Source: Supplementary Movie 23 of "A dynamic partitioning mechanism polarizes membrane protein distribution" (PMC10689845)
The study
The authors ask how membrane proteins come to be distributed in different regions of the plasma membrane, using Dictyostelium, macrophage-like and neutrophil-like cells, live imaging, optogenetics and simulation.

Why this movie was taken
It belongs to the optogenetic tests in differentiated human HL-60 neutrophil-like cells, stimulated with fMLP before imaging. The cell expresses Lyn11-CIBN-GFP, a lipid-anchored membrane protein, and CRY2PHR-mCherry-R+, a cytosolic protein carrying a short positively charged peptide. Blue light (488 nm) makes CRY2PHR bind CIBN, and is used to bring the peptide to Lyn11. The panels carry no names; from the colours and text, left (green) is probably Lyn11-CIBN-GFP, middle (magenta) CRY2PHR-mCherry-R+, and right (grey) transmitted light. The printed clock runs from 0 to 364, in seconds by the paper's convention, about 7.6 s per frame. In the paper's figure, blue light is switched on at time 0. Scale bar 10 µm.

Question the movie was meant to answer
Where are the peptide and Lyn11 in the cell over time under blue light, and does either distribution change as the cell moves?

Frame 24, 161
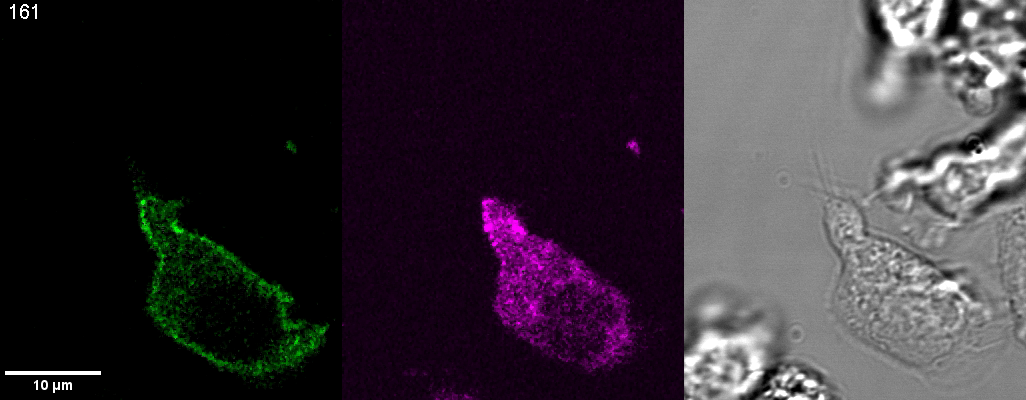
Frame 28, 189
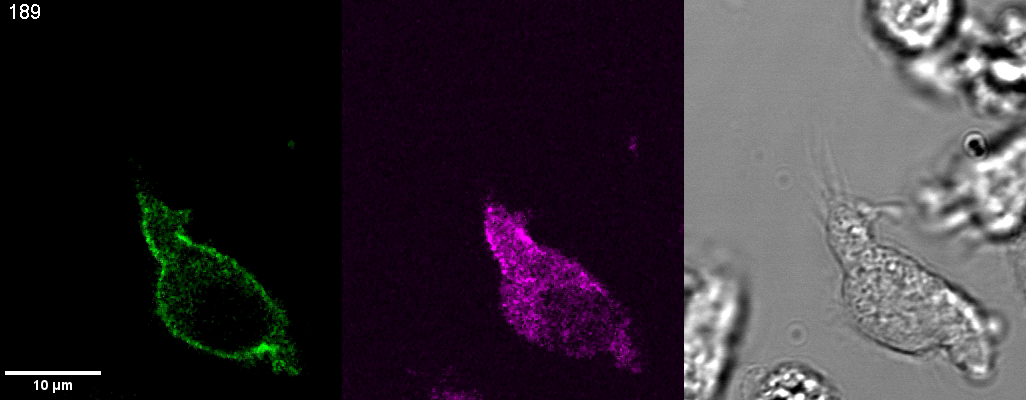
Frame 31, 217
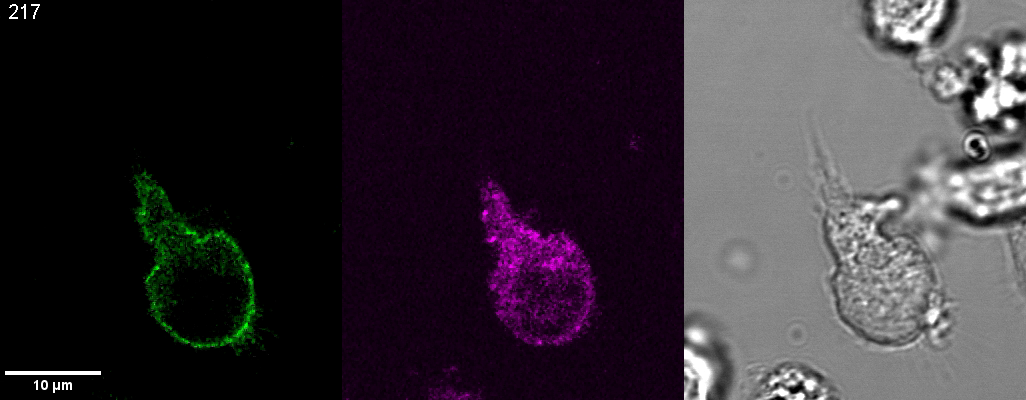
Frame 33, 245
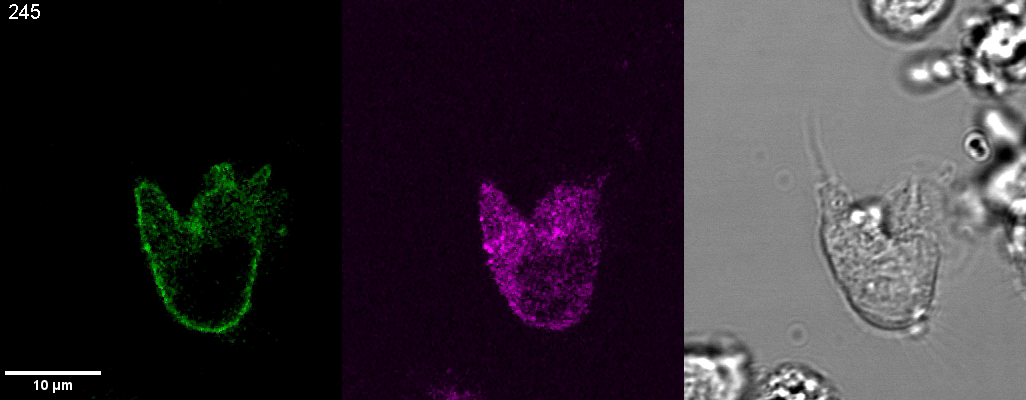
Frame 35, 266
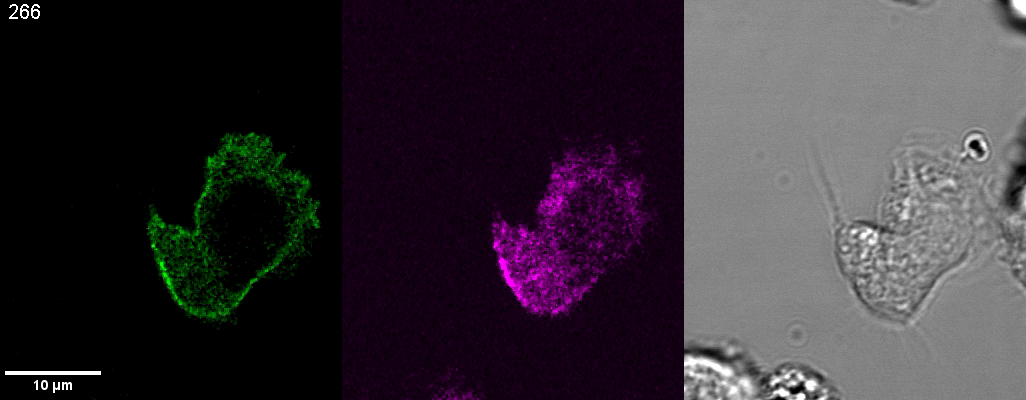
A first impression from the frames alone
Front collapses after contact and a new front grows from the shoulder beside the peptide-rich tail. Seen: the lobe reaches a neighbour's edge (clock 161-168), the front collapses, the cell rounds up by 217, and by 231-245 a new lobe grows from the neck shoulder, nearly opposite the old front. Established: a uropod is normally resistant to protrusion, and lowering inner-leaflet negative charge has been reported to promote protrusion. Inference: R+ gathered near the tail may have neutralised enough local charge to make the shoulder excitable. Contact-induced repulsion or a spontaneous fMLP-driven reversal would look the same. The later tail crescent holds even more peptide and does not erupt, which argues against a simple charge trigger.

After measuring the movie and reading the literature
Neutrophil reverses from beside its tail; control too
A crawling neutrophil-like cell lost its front while touching a neighbour and grew a new front beside its tail, and the one control cell with an uncharged peptide made nearly the same turn, so the charged peptide is not needed for such a turn.

What could not be tested comes first. There is one reversal in one R+ cell and one in one control cell; no unlit cell, no isolated cell, and no Rac, PIP3 or charge reporter. The cause of the turn is therefore untested.

The event is real. In Movie 23 the tracked neutrophil-like cell crawls down and to the right with a knobbed tail above it. Its front slows as it meets a neighbour: newly covered area falls from 2,461 px per frame at frame 20 to 640 at frame 23, while transmitted light shows the gap to the right-hand cell narrow at frame 22 and closed at frames 24-26. The cell shrinks by about 40% and is round by frames 30-31. A thin, Lyn11-positive, peptide-poor edge appears on the shoulder beside the tail at frame 29, and the sector there extends from 44 to 147 px between frames 29 and 34. The lobe is about 55 degrees from the tail and about 105 degrees from the last front direction; "nearly opposite" fits net travel only.

The proposed charge cause is not supported. Per Lyn11, the shoulder's peptide (0.64-0.82) lies within the range of the flanks; the neck notch is richer, about 1.0-1.1. Against my reading, raw red at the shoulder is modestly above the rim mean. The first reader's refutation test asks for frequency and site; only the site could be checked, and 1 of 1 control cell matches. In Movie 24, with uncharged peptide, it forms the same neck and knob among neighbours, loses its front, ruffles beside its tail at frames 73-75, passes through the same V shape and leaves. The R+ cell turns again at frames 43-49 while its peptide-rich crescent does not erupt.

Contact may have helped: both reversals occur among touching cells. But the order of stalling and contact is unresolved, the R+ cell's new front pressed on a neighbour at frames 34-38 without collapsing, and the control front touched neighbours for about ten frames before withdrawing. A thread from the tail to a floating clump is uncontrolled.

Fig. 7e jumps from 154 to 287 s across the reversal, and Supplementary Fig. 14d includes the control's V shape at 567 s; the passages found discuss neither. HL-60 reversals and U-turns are described in PMC8595366 and PMC10553818, driven there by local light.

Conclusion: a genuine but ordinary repolarisation, possibly prompted by contact. In these two cells charge is not needed for it; whether R+ changes how often or where cells reverse stays open.

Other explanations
1. Contact-induced front collapse (contributes perhaps 45%; overlaps the best explanation). For: collapse coincides with contact in 1 of 1 R+ event, and the 1 control reversal is also among touching cells. Against: growth was already slowing as contact began; the new front pressed on a neighbour at frames 34-38 without collapsing; the control front had touched neighbours from about frame 60, some ten frames before it withdrew. Untested: isolated cells.
2. R+ neutralises charge and makes the shoulder excitable (about 6%). For: the adjacent neck notch is the peptide-richest rim (ratio about 1.0-1.1) and the shoulder's raw red is above the rim mean; the authors tie back regions to negative charge. Against: the shoulder's ratio lies within the flanks' range; the control cell does the same; the later, brighter crescent does not erupt. Untested: rate and site in many cells, charge sensor.
3. Pull by the thread joining the tail to the floating clump (about 5-10%). For: tether at frames 24-27 and a side process on the knob at frames 28-32. Against: the lobe starts at the shoulder, not at the tether.
4. Artefact of focus or mask (<3%): the change is plain in transmitted light.

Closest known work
Nearest opened: PMC8595366 (passages): optogenetic reversal of HL-60 cells; rear refractory through myosin II, weakly polarised cells reverse. Same: front-rear reversal in the same cell type. Differs: light-driven receptor at the rear, in channels, no contact.
PMC10553818 (passages): local PI3K light at the back of HL-60 cells gives U-turns or depolarisation. Differs: imposed stimulus, no charged peptide.
Not opened (abstract openings only): PMC10150694, competing fronts of HL-60 cells at channel splits; PMC4398973 and PMC5482063, contact inhibition in fly hemocytes and in osteoblasts, the latter with local retraction and distal protrusion.
Left as new: only a single unstimulated-by-local-light example with the new front on the flank beside the tail; no new mechanism. My searches found no paper on charged-peptide-induced reversal in neutrophils, but they match titles and abstracts only.

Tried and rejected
Peptide drop at the shoulder preceding the lobe (ratio 0.65 to 0.25 at frame 29): rejected, because it vanished with a red-based rim. "Shoulder not enriched" in raw red: not kept, because a check shows it above the rim mean; kept only for the ratio against the flanks. Collapse clearly before contact: not claimed, because the gap is already a few pixels at frame 22 and the lobe leaves the image at frames 20-23. Automatic segmentation of the control cell merges with neighbours (frames 60-71 and 87-88), so the control is judged by eye and its peptide was not measured.

